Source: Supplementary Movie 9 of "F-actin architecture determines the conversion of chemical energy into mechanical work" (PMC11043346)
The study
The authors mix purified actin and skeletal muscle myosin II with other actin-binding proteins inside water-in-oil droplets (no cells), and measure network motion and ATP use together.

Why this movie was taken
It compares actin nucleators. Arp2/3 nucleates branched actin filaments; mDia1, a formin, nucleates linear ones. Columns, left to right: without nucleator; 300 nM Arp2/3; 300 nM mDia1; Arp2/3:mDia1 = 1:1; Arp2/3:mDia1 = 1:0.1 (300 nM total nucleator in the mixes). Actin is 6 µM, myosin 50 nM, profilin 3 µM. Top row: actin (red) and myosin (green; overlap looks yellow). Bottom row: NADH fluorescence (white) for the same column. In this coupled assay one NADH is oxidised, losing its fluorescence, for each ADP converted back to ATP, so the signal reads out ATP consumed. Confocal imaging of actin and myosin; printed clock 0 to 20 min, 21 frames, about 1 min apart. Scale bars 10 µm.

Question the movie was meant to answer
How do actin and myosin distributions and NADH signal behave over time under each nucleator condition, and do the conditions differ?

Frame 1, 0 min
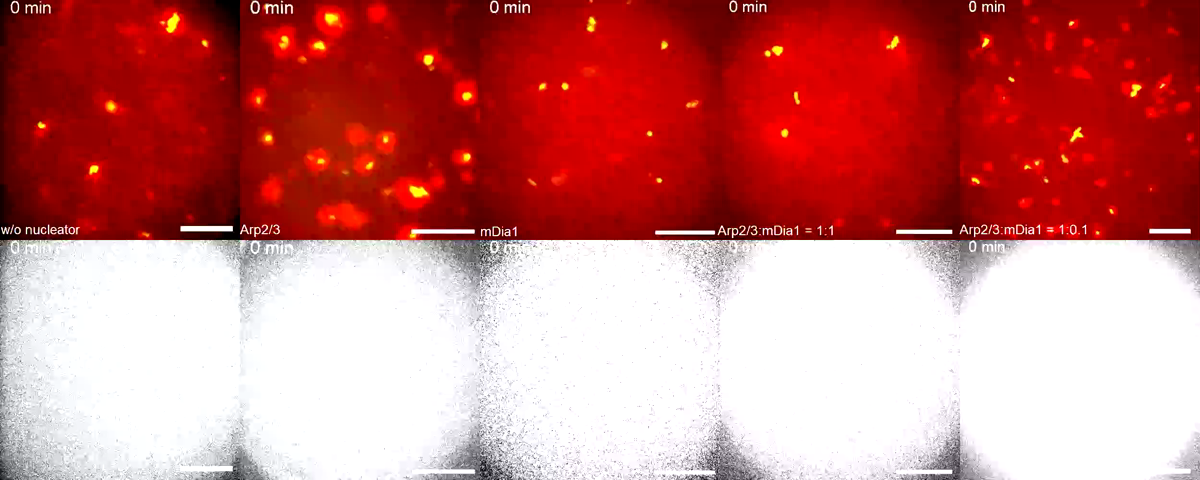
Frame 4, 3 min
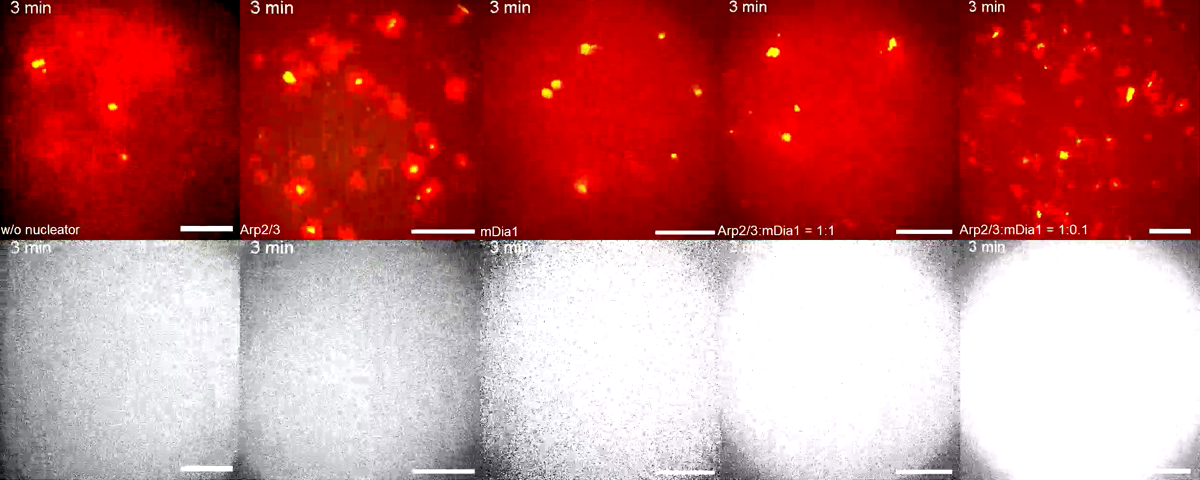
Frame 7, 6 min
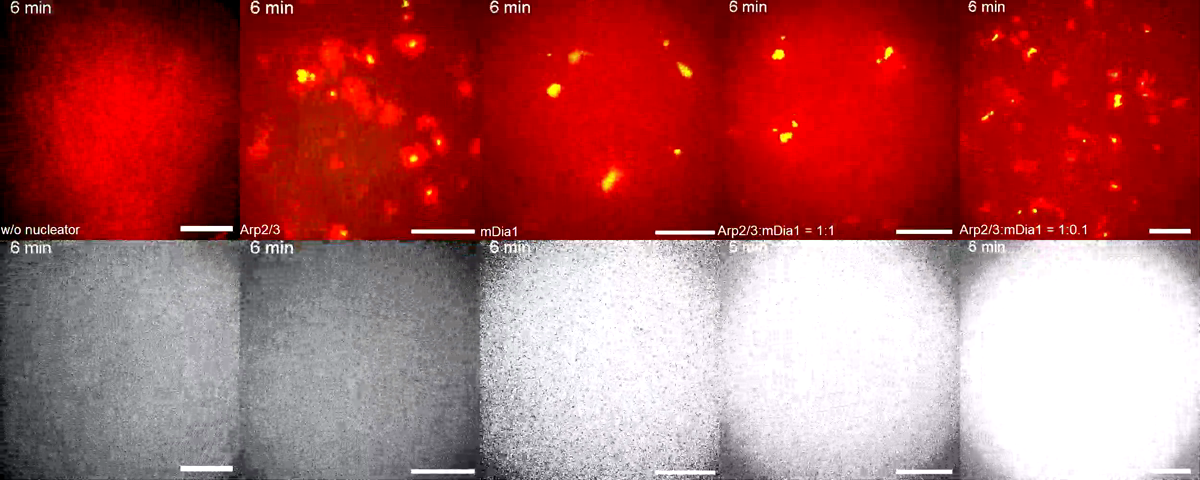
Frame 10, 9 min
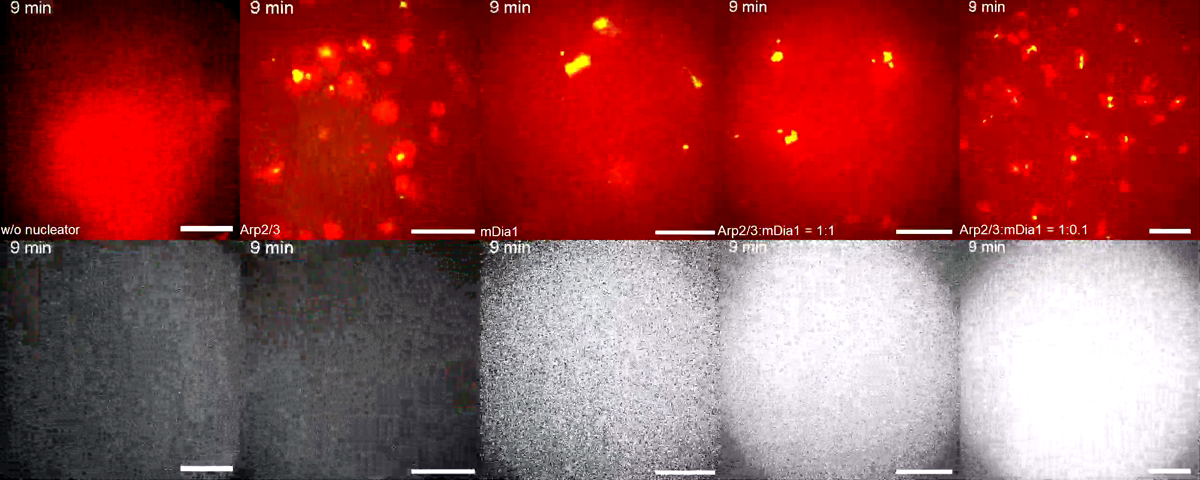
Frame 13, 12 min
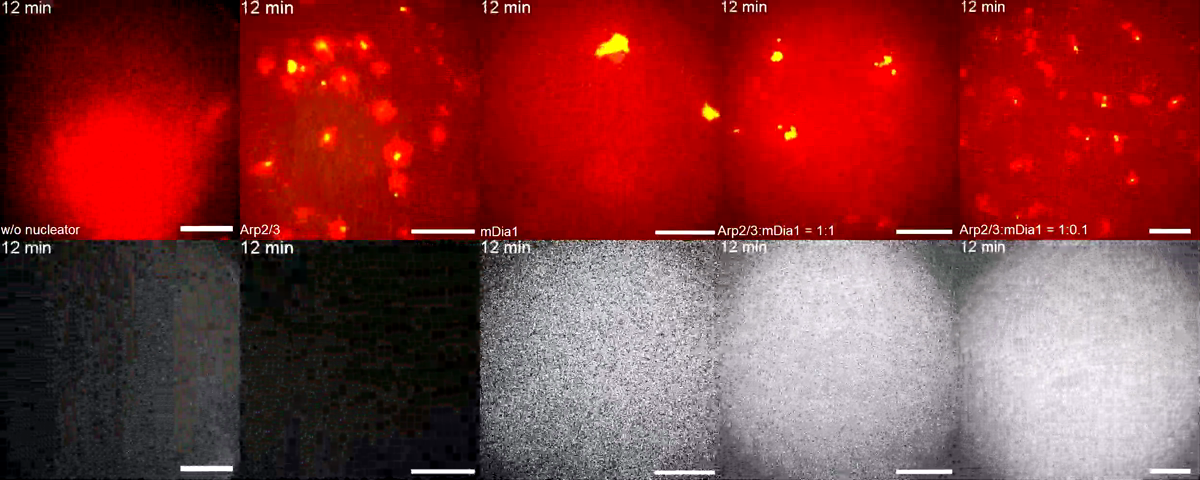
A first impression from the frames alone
A small share of mDia1 accompanies much slower NADH loss although actin stays patchy. Both droplets keep scattered actin patches throughout, yet Arp2/3 reaches the NADH floor and 1:0.1 remains the brightest at 20 min. At 300 nM total, the mix still holds roughly 270 nM Arp2/3, so a small amount of formin would have to change turnover strongly. Inference: mDia1 with profilin may divert monomers into linear filaments that are too fine to see between the patches, changing how many heads engage or how often they cycle. The patches also carry less visible myosin than the Arp2/3 clumps. Against this, starting levels are clipped and only one droplet is shown per condition.

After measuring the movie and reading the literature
A little formin slows ATP use, already published
Adding a small share of the linear-filament nucleator mDia1 to a branched actin network slows how fast myosin burns ATP while the actin stays in scattered patches, a result the authors themselves measured over several droplets and discuss.

Myosin burns ATP while pulling on actin, and the arrangement of the actin matters. The first reader noticed that a droplet with mostly Arp2/3 and a tenth as much mDia1 stays patchy like the Arp2/3 droplet yet keeps its NADH far longer.

What cannot be tested here is the cause. No movie has this mix without myosin or a stated profilin-only control, and none resolves thin filaments.

The observation itself holds in 2 of 2 movie pairs. In Movie 9 the Arp2/3 panel ends at 2 of 255 and the 1:0.1 panel at 137. Early panels are clipped white, so I timed the unclipped fall: 27 display units per minute against 11. Extrapolating the fall to the floor avoids relying on equal display gain, and gives 12 against 32 minutes. In Movie 8 the effect is smaller: 13 against 18-20 minutes, and 1:0.1 is not the brightest. Movie 8 also shows mDia1 alone falling only slightly more slowly than Arp2/3 (30 against 35 units per minute), so single droplets do not show a fixed twofold effect.

Patches persist in 1:0.1 in both movies, while clumps merge in mDia1. The myosin claim is weaker. After correcting for magnification, Movie 9 has less bright myosin and smaller patches; Movie 8 has equal patch coverage and similar bright myosin area, though fewer positive patches.

The finding is in the paper. Consumption is 25.1 ± 7.5 µM per minute at 1:0.1 (8 droplets, 4 experiments) and 44.9 ± 11.4 for Arp2/3 (15 droplets, 9 experiments), significantly different in Fig 3i. The Discussion singles out 1:0.1 and proposes that linear filaments act over long distances and load the motors. Efficiency at 1:0.1 is plotted too. Fig 4 plots only the 1:1 mix. Droplet size and a lower Arp2/3 dose do not explain the effect. Without myosin, Arp2/3 and mDia1 droplets use ATP equally slowly.

The mechanism remains inference. Monomer diversion has precedent, since profilin is reported to favour formin over Arp2/3 assembly, but reduced patch cover appears only in Movie 9. The load account sits uneasily with power no different from Arp2/3. Rates flat from about 27 to 300 nM mDia1 fit a saturating formin or a shared component such as profilin. Methods do not name the profilin columns, the no-nucleator droplet also appears in a movie whose caption has no profilin, and an earlier recipe lists profilin for formin networks only. Against this, the caption gives profilin for the whole movie. Arp2/3 with profilin and no mDia1 would decide.

Verdict: real and already reported; low novelty.

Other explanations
1. Profilin, or another component shared by the mDia1 mixes (about 25%). For: mean rates are flat from about 27 to 300 nM mDia1 (25.1, 24.0, 23.2 µM/min); the no-nucleator droplet of Movie 9 is the same as '0 nM Arp2/3' in Movie 10, whose caption lists no profilin (image correlation 0.98-0.99); the group's earlier recipe lists profilin for mDia1 networks and not for Arp2/3 networks. Against: the Movie 8/9 caption gives 3 µM profilin without exception; Methods do not name the columns; a saturating mDia1 effect is equally flat. No profilin-only control in the passages read.
2. Less polymer or turnover (about 8%). Myosin-free rates are low and equal, but 1:0.1 was not tested and polymer mass was not measured.
3. Batch or coupling-enzyme differences (about 5%); N = 4 at 1:0.1; the size of the effect differs between Movies 8 and 9. Not testable here.
4. Display gain or clipping (about 3% for the slowdown). The gain-free time to floor keeps the order in 2 of 2 movies. Clipping does explain the white plateau, and may explain 'brightest' in Movie 9.
5. Slightly fewer Arp2/3 (270 against 300 nM), about 2%: 60 nM alone is as fast as none.
6. Droplet size, about 2%: not different, and size does not separate the groups.

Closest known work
PMC11043346 (opened; source) is nearest: the same observation with statistics. What is left as new is only an untested mechanism (monomer diversion or profilin). PMC9669029 (opened by passages): same group, myosin motion in mDia1 and Arp2/3 networks on bilayers; branched actin inhibits contraction; no ATP-rate measurement in passages read; profilin listed for mDia1 networks only. PMC6586355 (opened by passages): beads growing branched and formin networks together; states that profilin favours formin over Arp2/3 assembly; no myosin ATP use in passages read. PMC4110400 (opening only): cortical nucleators. PMC13320965 (opening only): calorimetry of crosslinked actomyosin, no nucleator mix in the opening.

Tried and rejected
Ranking by end brightness: panels clip at the start. Log slopes: contaminated by the floor. Raw myosin pixel counts: magnification differs, so redone in µm2. 'All mDia1 droplets fall at half rate': true in Movie 9 (3 of 3), not in Movie 8, where mDia1-only falls at 29.8 against 34.6; claim dropped. Patch-actin loss: Movie 9 only. Positive control: the patch measure finds clumps merging in mDia1 in both movies (0.84 to 0.25 and 1.29 to 0.29 per 100 µm2).

